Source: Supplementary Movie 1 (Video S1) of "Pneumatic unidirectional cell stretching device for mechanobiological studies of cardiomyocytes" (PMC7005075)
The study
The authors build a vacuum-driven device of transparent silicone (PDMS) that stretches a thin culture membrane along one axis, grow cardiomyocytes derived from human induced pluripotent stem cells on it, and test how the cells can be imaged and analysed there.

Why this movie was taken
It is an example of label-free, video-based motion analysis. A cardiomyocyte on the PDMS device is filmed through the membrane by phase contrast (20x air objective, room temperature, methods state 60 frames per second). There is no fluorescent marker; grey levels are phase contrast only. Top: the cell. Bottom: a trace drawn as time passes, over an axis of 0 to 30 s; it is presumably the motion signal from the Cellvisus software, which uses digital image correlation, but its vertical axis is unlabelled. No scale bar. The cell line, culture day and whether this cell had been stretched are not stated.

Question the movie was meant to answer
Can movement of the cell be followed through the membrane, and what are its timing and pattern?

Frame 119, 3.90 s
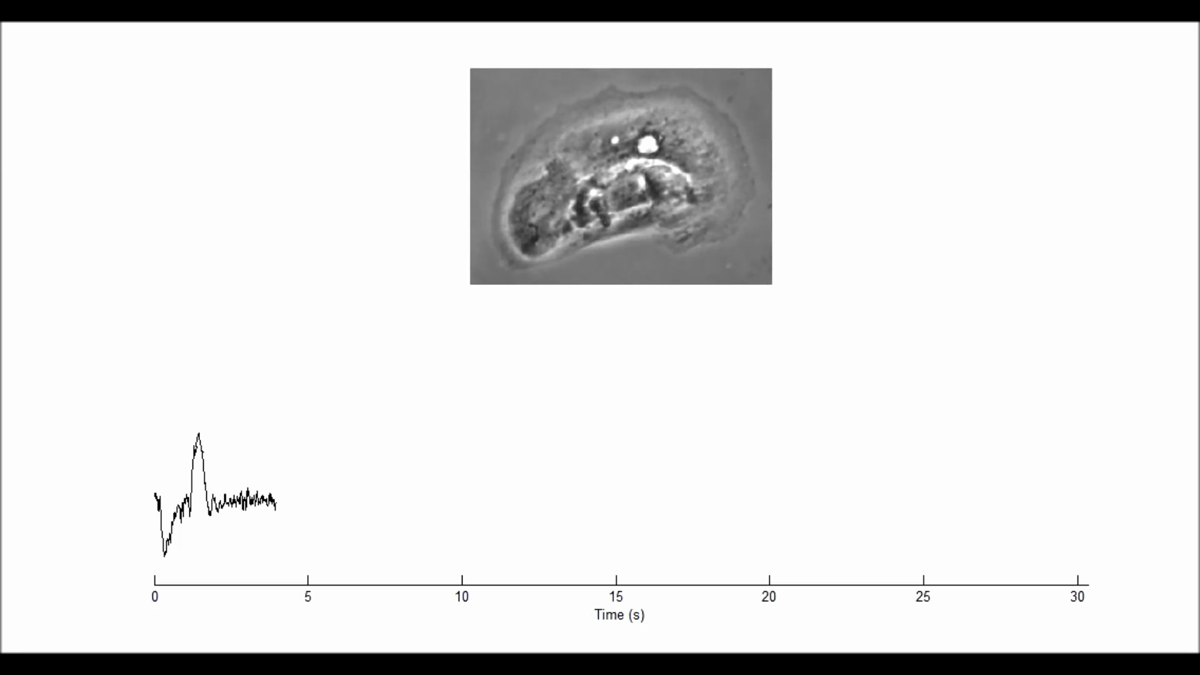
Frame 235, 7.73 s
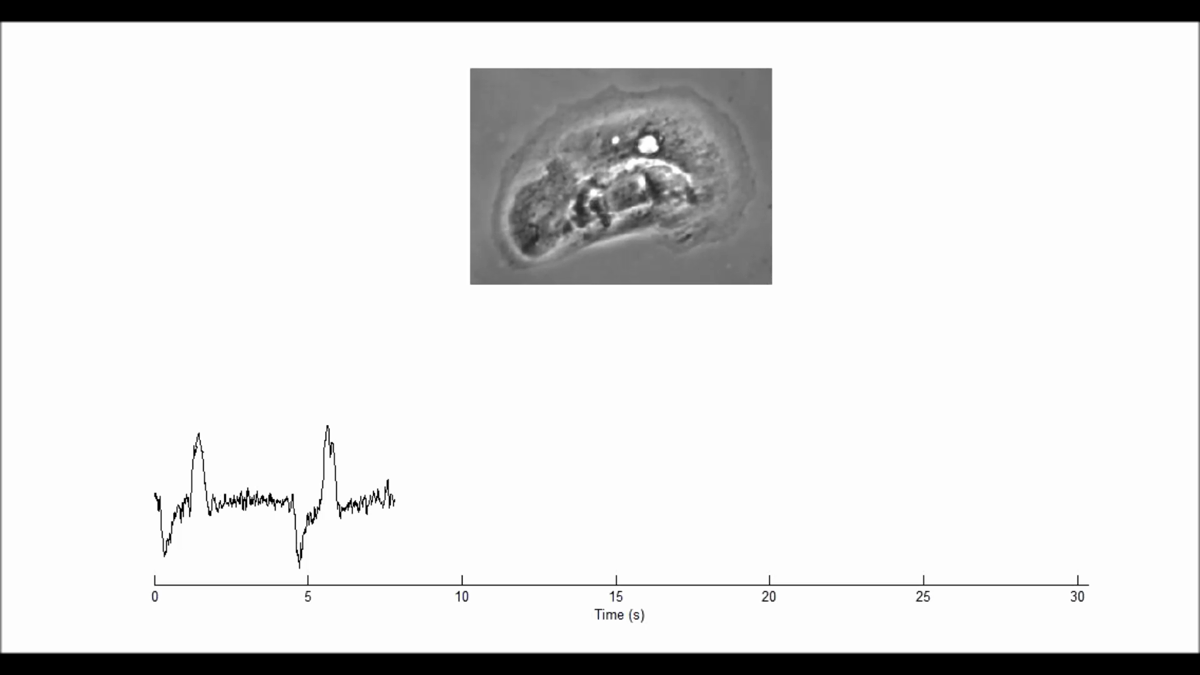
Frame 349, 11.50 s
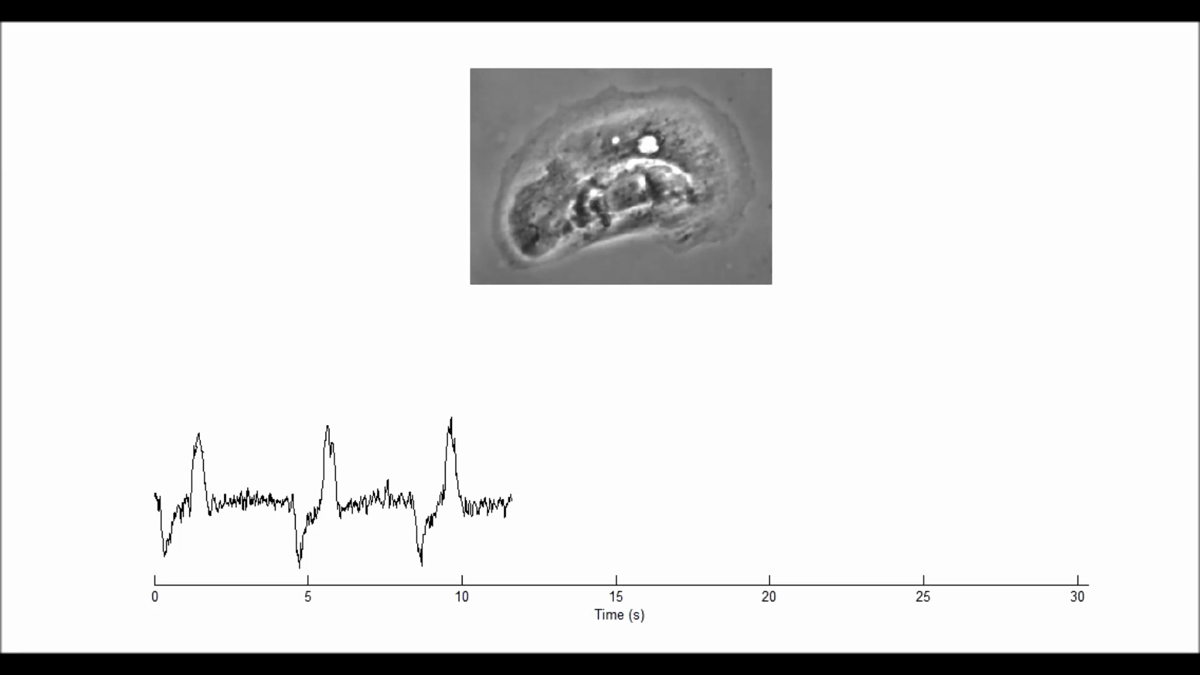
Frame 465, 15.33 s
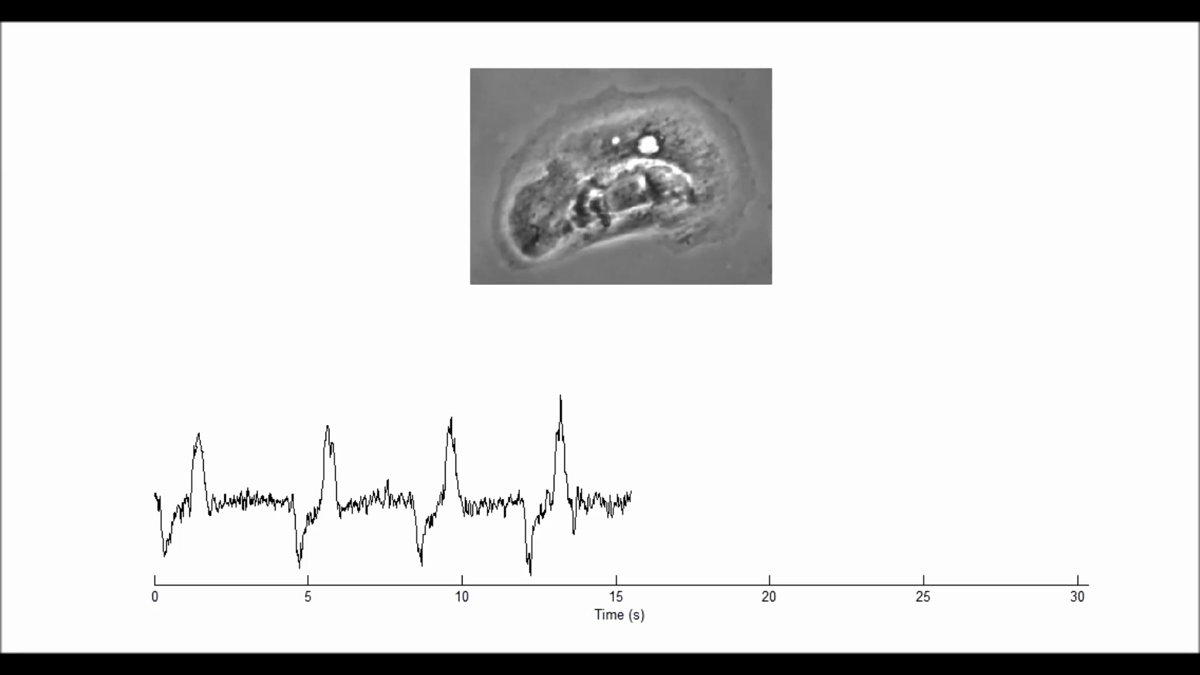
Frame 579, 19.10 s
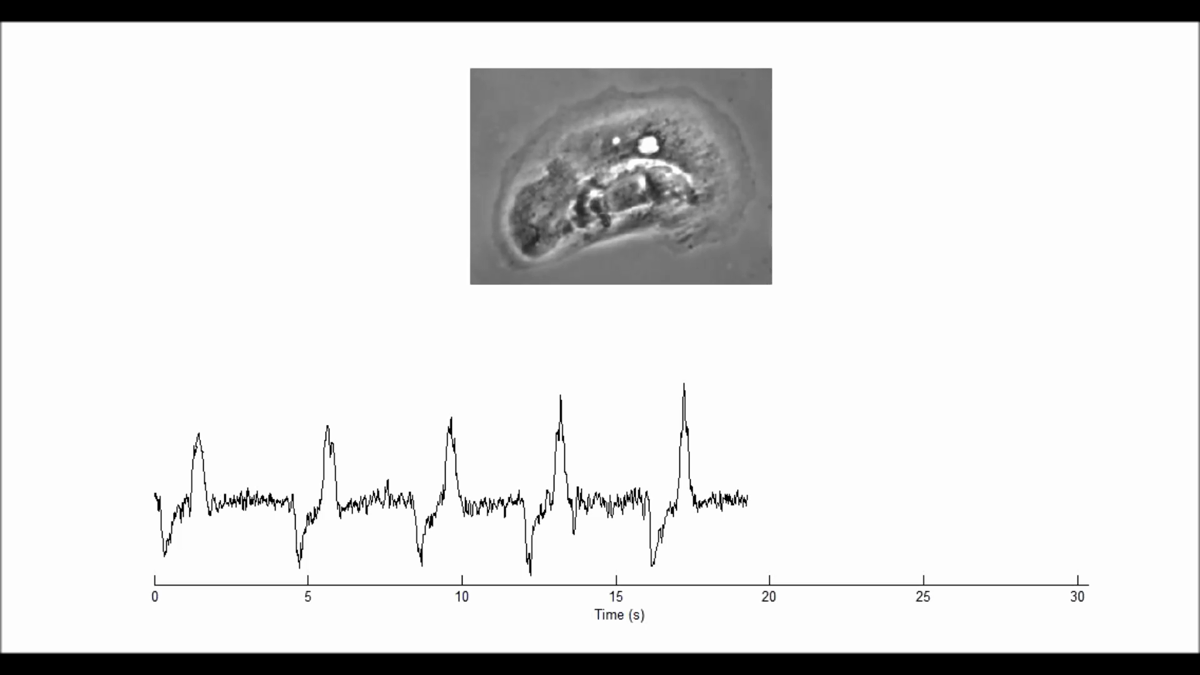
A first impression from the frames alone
Relaxation passes through the cell in order: the thick middle lets go first and overshoots its rest position, and the narrow end follows about 0.3 s later. Seen (frame-by-frame notes): in every beat the middle recoils first, usually swings past its resting place by about twice its contraction displacement, then creeps back over 0.5-1 s. The late-hold frames (9.42, 17.11, 24.85 s) show the narrow end and junction still in the contracted texture. Established: in isolated myofibrils, relaxation starts with a slow phase and then a rapid 'give' of individual sarcomeres that spreads along the myofibril, and inertia is negligible at this scale. Inference: regions still shortened may pull already relaxed, compliant regions beyond rest length, giving a whole-cell version of sequential sarcomere give. The fixed order suggests a built-in difference in calcium removal, load or myofibril content rather than chance. Alternatives are rotation or thickness change of the nuclear region, which would alter phase contrast without real overstretch.

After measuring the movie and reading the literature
Cell centre overshoots rest position while relaxing
In all eight recorded beats of one heart muscle cell, the core around the nucleus swings past its resting place as the cell relaxes and then drifts back, possibly because the part on its right side is still shortening after the left side has let go.

What cannot be tested comes first: this movie has no calcium, sarcomere, force or depth signal, so the cause of what follows is inferred from one cell in projection.

A heart muscle cell is usually pictured as shortening and returning to where it began. In this one, the core around the nucleus shoots past rest as the cell relaxes and then drifts back. A synthetic 2-pixel push was recovered to about 0.2 px, and a second tracker and three reference images agreed. The right nuclear edge peaks 2.4-3.4 px beyond rest in seven beats and 1.5 px in the eighth, returning with a time constant near 0.2 s. The overshoot is real, 8 of 8 beats.

It is also local. The nucleus and the cytoplasm just right of it overshoot in 8 of 8 beats, but the lower edge does so in 1, the large droplet in 2 and the far right in 0-2. 'Twice the contraction displacement' holds only near the nuclear centre.

The claimed order is partly right. Narrow-end points trail the nuclear centre in 6 and 8 of 8 beats, by about 0.1 s rather than 0.3 s. The far right trails too, in 7 of 8. A texture measure ranked the nucleus last, though the overshoot confounds it.

The strain pattern suggests why. As the mid-cell part left of the nucleus lengthens, the part right of it shortens beyond its contracted length: 11 of 12 mid-cell pairs in 8 of 8 beats, three of them free of the nucleus. Stretch past rest on the left is less uniform: 7 of 12 pairs in 7-8 of 8 beats, the other five in 1 to 6. The rim and lower edge do not show the right-side pattern.

The best account, at about even odds, is a tug-of-war in the central band: the left side gives first while the right still pulls. Pulling is inferred, because inertia is negligible at this scale. The main rival, a roll, tilt or slip of the nuclear core relative to its surroundings, gained weight from the still edges. The first reader's narrow end lies on the wrong side to pull the core right.

The paper reports only that beating times can be extracted, and shows a still of this cell; Figs. 3 and 4 hold no beating data. The principle is known: sarcomeres pop beyond rest at the end of contraction in hiPSC cardiomyocytes and give in isolated myofibrils. What remains is a regional, same-side-every-beat case that displaces the nucleus. Labelled sarcomeres and calcium on both sides, with depth imaging, would decide.

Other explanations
1. The nuclear core rolls, tilts or slips relative to the layers around it, by changing thickness or unequal pulls above and below (about 30%, raised). For: overshoot is absent in most beats at the lower edge, droplet and far right, and uneven on the upper rim; the nucleus is still rotated about 2.7 degrees at the peak (3.4 in the hold). My earlier use of droplet and lower edge as features that move along was wrong: measured from the pre-beat baseline they do not. Against: three feature pairs outside the nucleus also show the right-side shortening in 8 of 8 beats; image sharpness stays at its contraction level (9.2 against 9.4; rest 8.6-8.7), which is only a weak test.
2. Passive viscoelastic creep and recovery (about 15%). For: near-exponential return. Against (inference): creep in the contracted position should leave the nucleus left of rest.
3. First reader's version, a still-contracted narrow end pulling the middle (under 5%): that end lies left, the overshoot goes right.
4. Tracking, drift or compression artefact (under 3%): synthetic control, two trackers, three references, eight beats.

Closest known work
Nearest: PMC13574337 (passages opened). In hiPSC cardiomyocytes, sarcomeres in a tug-of-war extend well beyond resting length ('popping'), often at the end of contraction, while neighbours go on contracting. Heterogeneity was mostly stochastic on 5 and 9 kPa and increasingly static on stiffer substrates; PDMS is stiff (general knowledge), so a fixed pattern here fits that trend. Same: overextension of one part while another shortens, during relaxation. Different, and what is left as new: an unlabelled regional version with the same side in every beat that displaces the nucleus; that paper says whole myofibrils never elongated beyond rest.
PMC7932984 (passages opened): a few weaker sarcomeres 'give' and inter-sarcomere dynamics dominate fast relaxation. Same principle, isolated myofibrils.
PMC5570434 (passages opened): regional re-lengthening within one cardiomyocyte, tied to local calcium decay. Different: no nuclear overshoot in passages read.
PMC12611788 (passages opened): nuclear strain follows nearby sarcomeres; nuclear length, not position.
PMC3984432 (passages opened): the Cellvisus method; sectors used because hiPSC cardiomyocytes beat non-uniformly.

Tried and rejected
Dense optical flow: meaningless on featureless background. Tracking-free texture-recovery map: the far right recovers first and the nucleus last, opposite to 'the middle lets go first', but the overshoot itself keeps nuclear texture away from rest, so it cannot rank middle against narrow end. Narrow-end interior tracking: neighbouring patches disagree in sign. Droplet and lower edge as evidence of a shared shift: withdrawn. Extra right shortening at the lower edge and upper rim: not found. With a contraction-hold reference the left stretch is smaller, +0.8 to +3.0% in 7 of 8 beats. Movie 2 calcium timing differs by about 0.3-0.5 s between its cells (that script stopped on its background region after printing the cells) and says nothing about this cell. Eight literature searches found no beat-locked nuclear overshoot; open titles and abstracts only.

